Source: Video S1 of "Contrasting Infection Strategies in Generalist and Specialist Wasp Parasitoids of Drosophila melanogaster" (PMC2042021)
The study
The authors compare two closely related wasp species that parasitise Drosophila larvae, Leptopilina boulardi and L. heterotoma. They look at host range, effects of wasp venom on host blood cells, and gene expression in attacked D. melanogaster larvae.

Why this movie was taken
It is introductory material illustrating egg laying by a parasitoid, not one of the measured experiments. It shows a female L. heterotoma with D. melanogaster larvae. The wasp strain (probably the authors' Lh14), the fly genotype and the larval age are not stated for this movie. It is a single greyscale view of whole animals, with no fluorescent marker described; brightness does not report any molecule. The clock at lower left runs from 1 min 13.6 s to 1 min 42.9 s, so about 29 s over 101 frames, roughly 0.3 s apart on average. No scale bar is visible and the scale is not given.

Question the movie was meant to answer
How does a female wasp behave towards a host larva around egg laying, which parts of her body are involved, and what does the larva do meanwhile?

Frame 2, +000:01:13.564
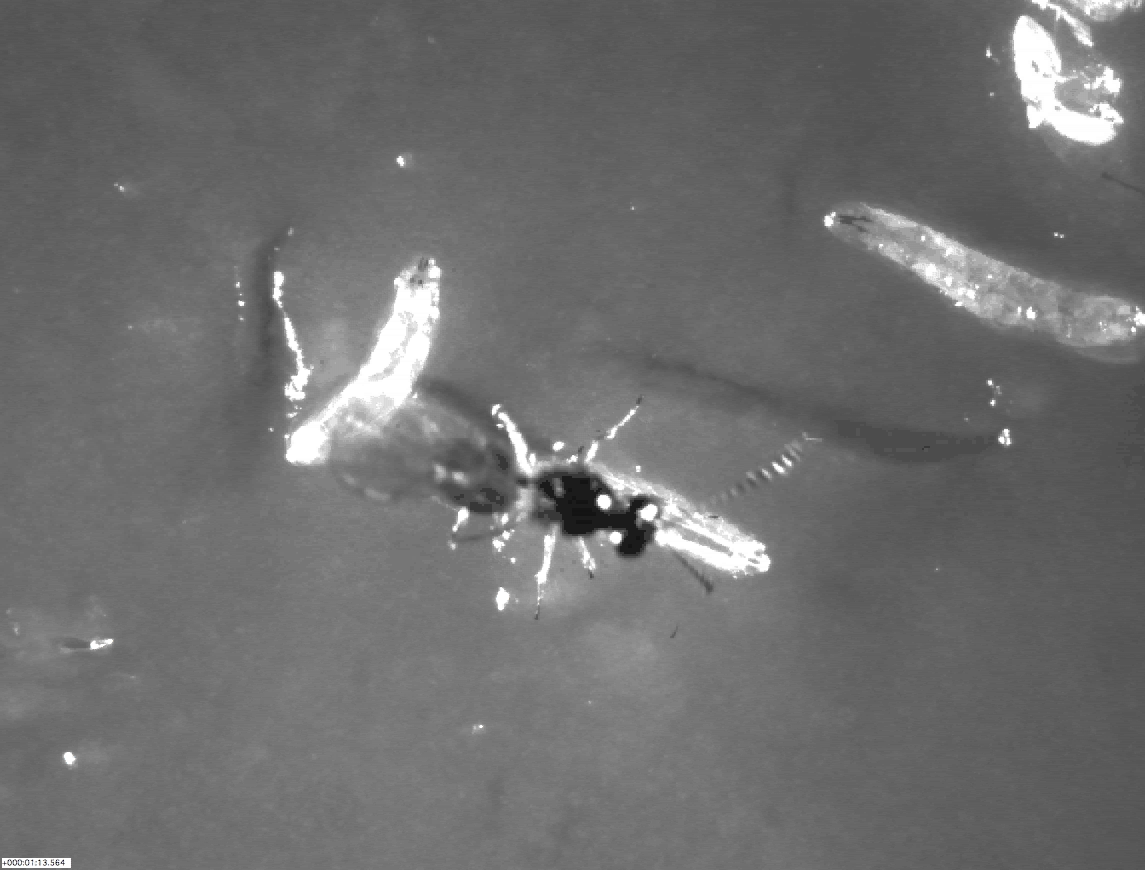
The system is a host–parasitoid encounter: a female *L. heterotoma* among *Drosophila* larvae. In *Leptopilina*, antennae and ovipositor sense the host. The ovipositor, a fine tube deployed from the abdomen, pierces the cuticle and places an egg in the blood-filled body cavity along with venom. In other work, *L. heterotoma* venom carries virus-like particles that destroy larval blood cells, preventing encapsulation of the egg. The larva's immediate defences are wriggling, rolling and crawling away. This movie can probe that behavioural contest, but not venom action or immunity.

The female is already in close contact with a host. Her dark thorax and head lie over a larva that emerges beneath her face, where paired bright lines, probably its main tracheae, run toward a tip that may carry the posterior spiracles. Her legs are splayed around it and her banded antennae reach forward and outward, while her translucent wings lie back over the abdomen. A second, bent larva lies against her rear end; its apparent length suggests a separate animal, although the overlap hides the connection. Another larva nearby shows dark mouthparts and is untouched. The ovipositor is not resolvable, so she could be probing, stinging, laying or simply standing there, and one frame cannot show whether either larva is struggling.

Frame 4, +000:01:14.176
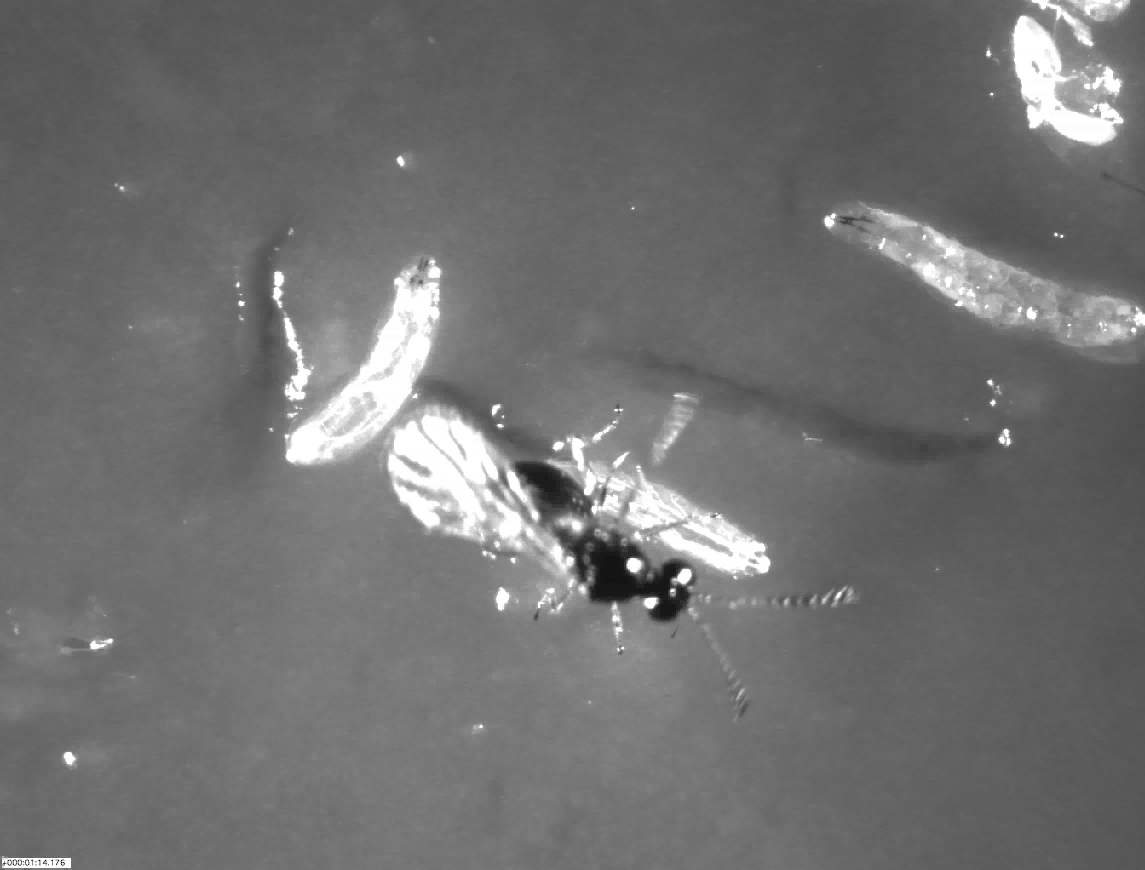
The female is shifting her stance on the host rather than leaving it. In about 0.6 s her head and thorax step sideways off the larva onto the substrate, but the legs on her near side still lie over or against it. Her dark abdomen, now visible beside the tilted wings, lies close to the larva's previously hidden end. This could bring the ovipositor within reach of the cuticle, but she could also be withdrawing, and no ovipositor is visible.

Her antennae swing ahead and to the side, away from the larva, so at this moment they are probably sampling the substrate. A blurred streak beyond the host is probably one of her legs in a fast step.

The host stays in place without visibly bending or rolling, so it shows no escape response to her footfalls. Her wings have cleared the bent larva, which confirms it as a separate animal; it also holds its posture.

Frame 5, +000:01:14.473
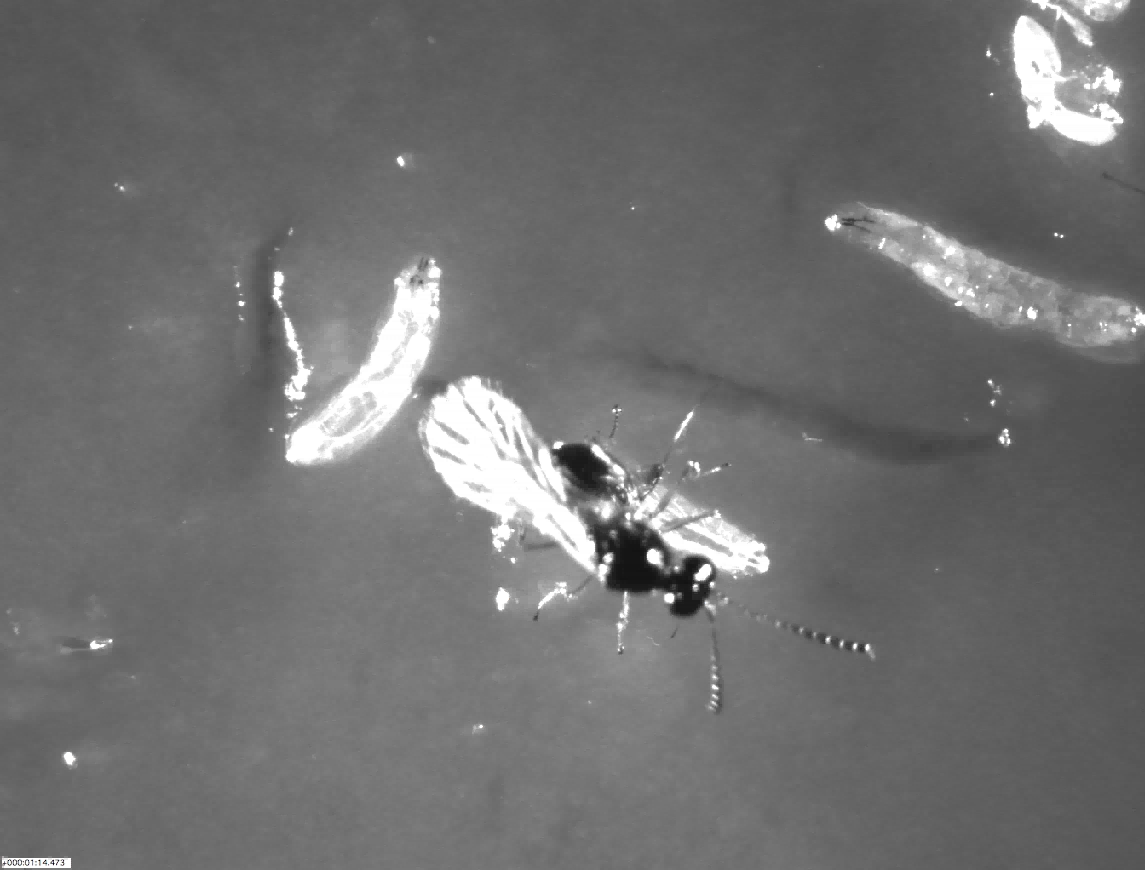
The female moves forward and sideways so that her abdomen comes over the host. In about 0.3 s her whole body advances, but the abdomen swings farther than the head. It and the legs beside it now cover part of the larva that was exposed before. This weakens the idea that she is withdrawing and suits positioning for the ovipositor, although no ovipositor or piercing is visible. If the exposed tip carries the posterior spiracles, her abdomen is nearer the larva's front half.

A leg now stands extended where the blurred streak was, supporting the reading of a fast step. Several legs straddle or touch the host, probably bracing her while sensory hairs on them register contact. Both antennae still point to the substrate beyond the larva, so antennal contact is not guiding the abdomen at this instant.

The host's exposed end stays in place without rolling, so there is still no visible defence; movement of the covered part would be hidden.

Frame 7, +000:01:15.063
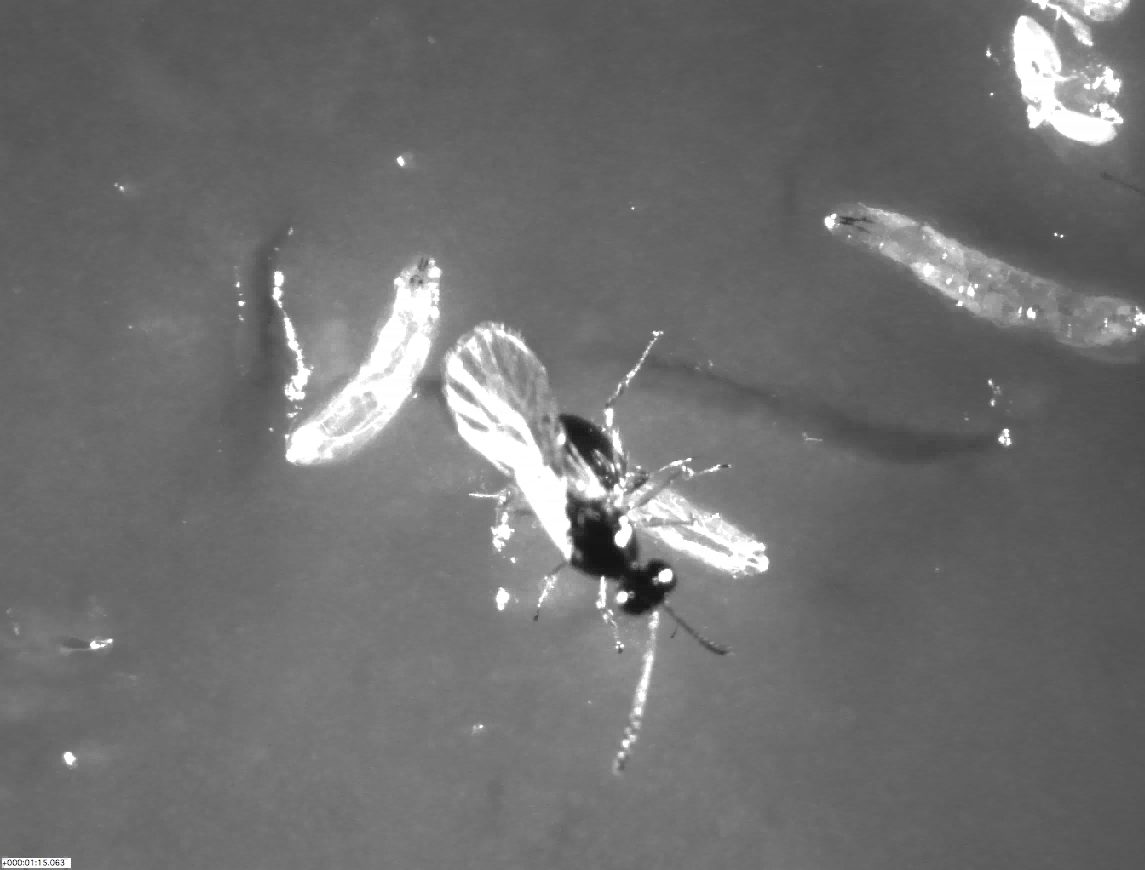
The female now turns in place over the host with a widened stance, which suits bracing for probing or egg laying better than walking on. Over about 0.6 s her head and thorax swing back and away from the larva's exposed end while several feet keep their footholds, and her body comes to lie more across the larva. A rear leg, probably a hind leg, reaches out beyond the host and then stays extended. The rear of her body moves less than her head, so the ovipositor could be engaged beneath her, but planted feet alone would also explain the pivot, and the abdomen's underside is hidden.

Her antennae first draw in near her face, then one reaches far ahead while the other stays bent. They are moving independently and still sampling substrate, not the host.

The host's exposed end does not shift even as she turns, so there is neither visible struggling nor dragging by the wasp.

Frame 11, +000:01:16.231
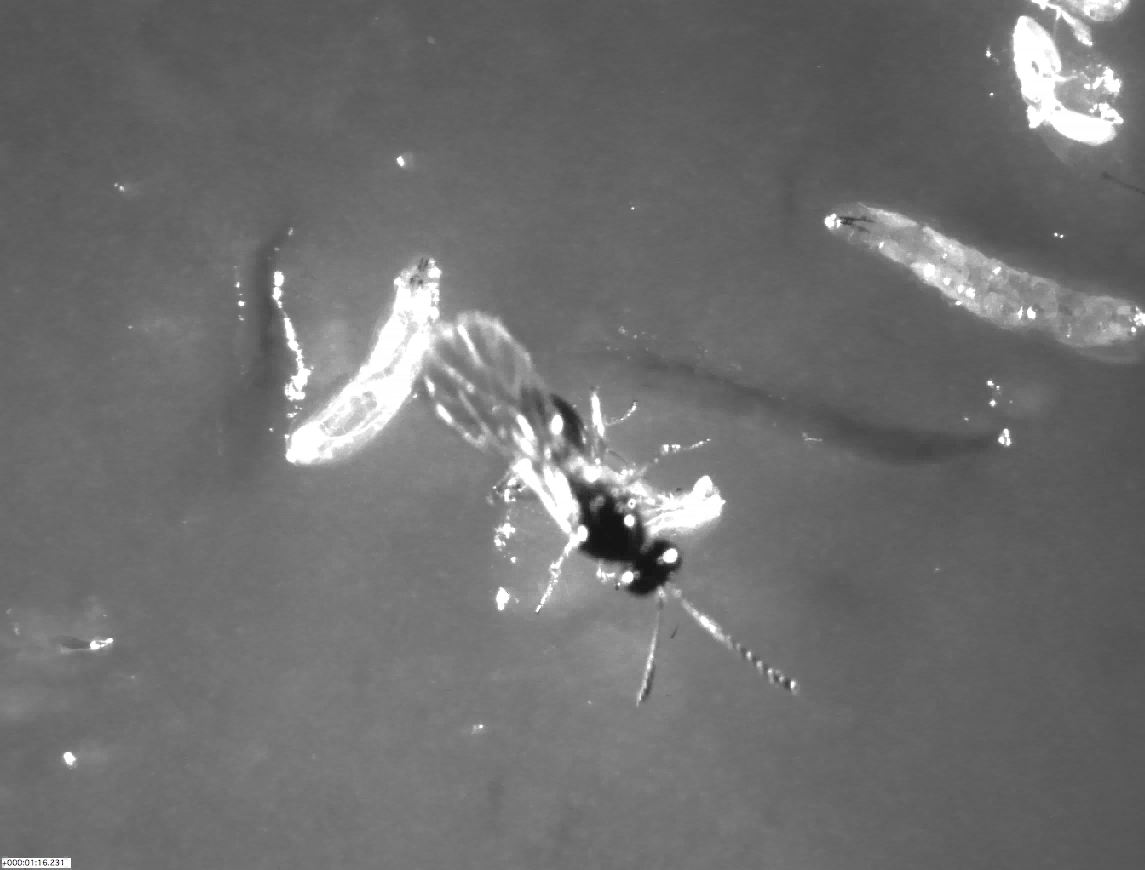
The host larva now bends strongly under the female, its first visible response. Its exposed end holds still at first and tilts slightly, then within about 0.3 s curls toward the wasp's rear legs. By the end it looks shorter and lies closer to her body. The paired tracheal lines curve with it, so its body-wall muscles are probably contracting on one side; being pushed by her legs is less likely, though one leg lies against the tip. In other work, ovipositor stings activate nociceptive neurons in the larval skin, triggering bending and rolling. That fits a puncture or probe here, but touch could also cause bending, and no ovipositor or full roll is visible.

The female stays over the host. Her outstretched rear leg is drawn in as the larva curls, probably to regain her grip, while her thorax barely shifts. Her antennae keep sweeping ahead, away from the larva, so her hold does not depend on antennal contact. The two neighbouring larvae stay still, so the response is local to the attacked animal.

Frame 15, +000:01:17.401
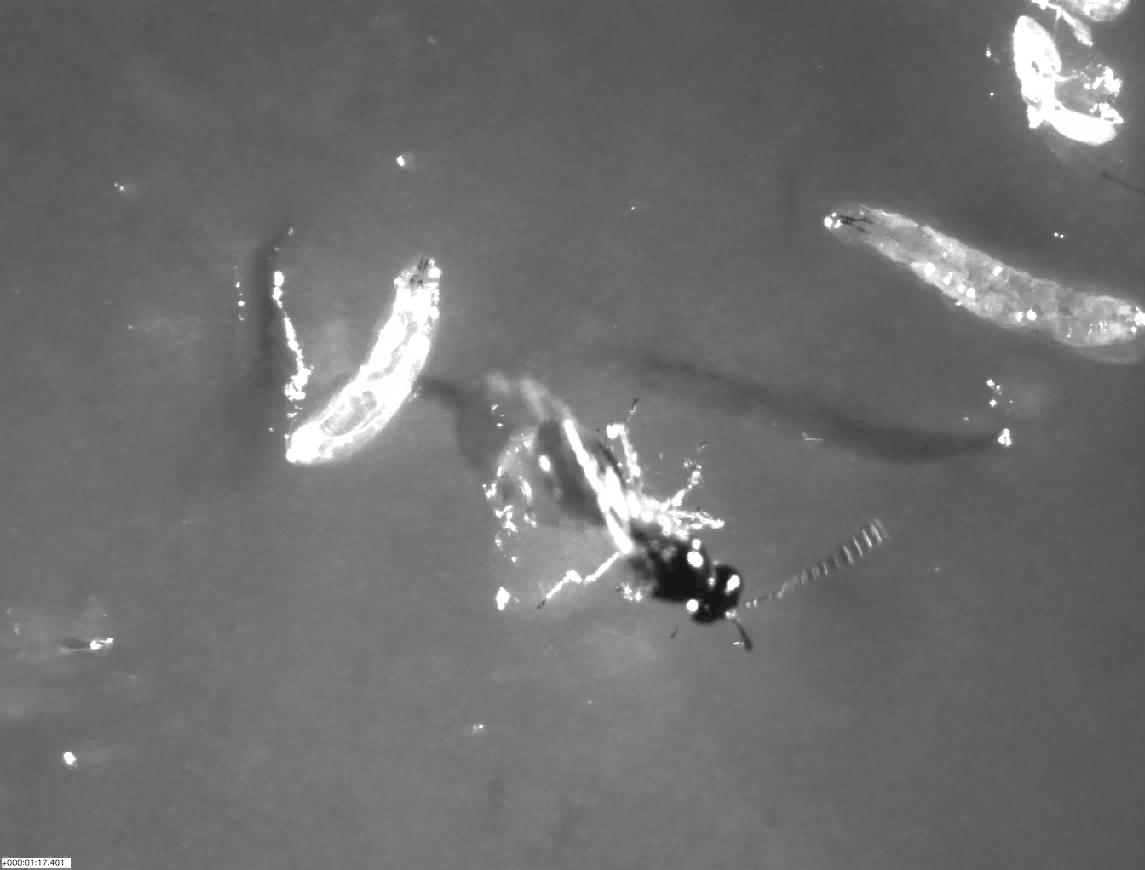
The struggle moves underneath the female: the host draws its exposed end in, and she tilts but keeps her place over it. The larva's bend tightens within about 0.3 s, and its exposed end then disappears beneath her thorax and legs. Meanwhile a pale, rounded part appears beside her abdomen on the opposite side. Small dark marks near its edge may be mouthparts, which would make this the host's head end. Sustained body-wall contraction, curling or partly rolling the larva, best explains both changes, although her legs could also be dragging it.

Her head and thorax advance while her wings swing from flat to nearly edge-on, so her body is probably rolling sideways. The heaving host could be tipping her, or she could be angling her abdomen to keep the ovipositor in reach; insertion remains unseen. One rear leg flings outward and is drawn back within about 0.3 s, probably to recover balance. Both antennae briefly drop from view, then one sweeps out to the side, so the hold again does not need steady antennal contact.

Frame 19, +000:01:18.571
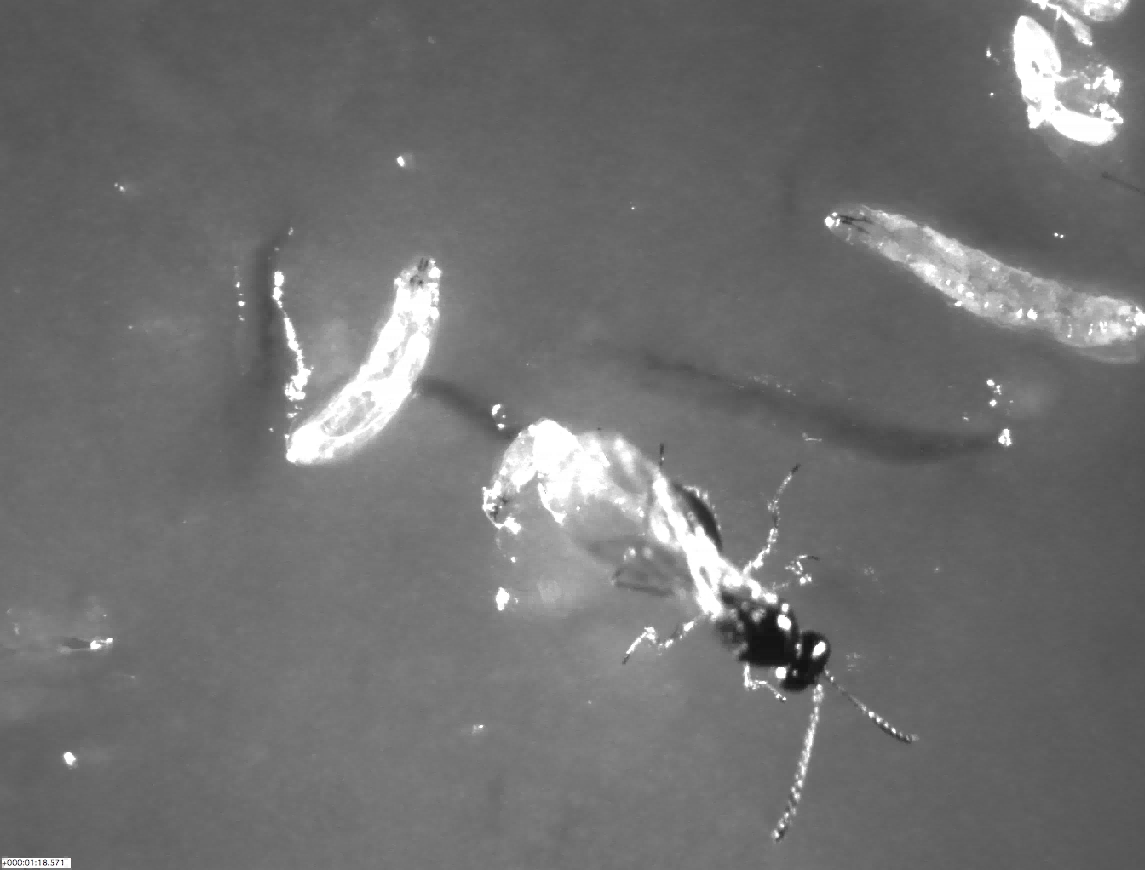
The female advances beyond the struggling host, but her rear stays against it, so she is probably holding or still probing it rather than simply leaving. In about 0.6 s her head and thorax move forward, uncovering a sharply hooked larva behind her; she then slows and holds several footholds. Dark marks at its free end strengthen the mouthpart reading, which would place the hind part of the host beneath her abdomen and wings.

The host's head end stays nearly in place while more of its body becomes visible toward her. Active bending, a pull from her abdomen and uncovering could all contribute. Most visible feet now rest on the substrate, so any hold is less likely to come from her legs. In other work, *Leptopilina* species have an ovipositor clip that restrains the larva during egg laying. That could link them here, but neither clip nor ovipositor is visible, and a slow departure remains possible.

Her antennae spread and sweep ahead, still away from the host.

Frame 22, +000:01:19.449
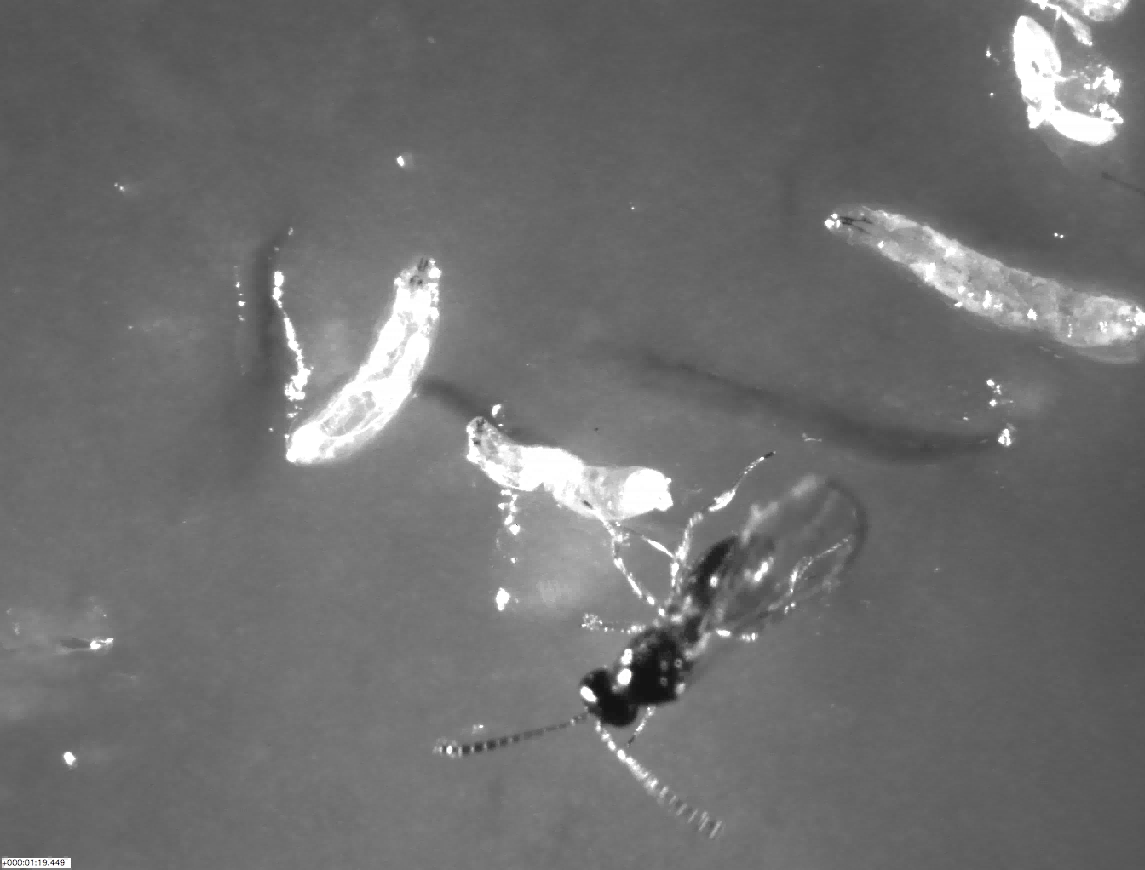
The female swings her abdomen off the host and faces a new direction, but she does not let go of it. She pivots roughly a quarter turn in about 0.6 s, her wings and abdomen leaving the larva first, then nearly stops with her body beside it. A curved limb briefly spans the gap to the host's hind end. Its thick dark base, and the foot that rests on the larva moments later, mark it as a leg rather than the ovipositor. By the end that foot still lies on the flank, and a second, finer link runs from beside it toward the bases of her legs. This could be the end of another leg or the ovipositor, so whether she is still inserted, and whether an egg was laid, cannot be told.

The host is now exposed from dark mouthparts to blunt hind end. Its head end first stays hooked, then swings outward within about 0.3 s as the body partly straightens. Opposing body-wall muscles are probably relaxing and contracting in turn, so it is still moving actively, with no sign of paralysis. Her antennae sweep the substrate ahead, so she may be about to leave or reposition.

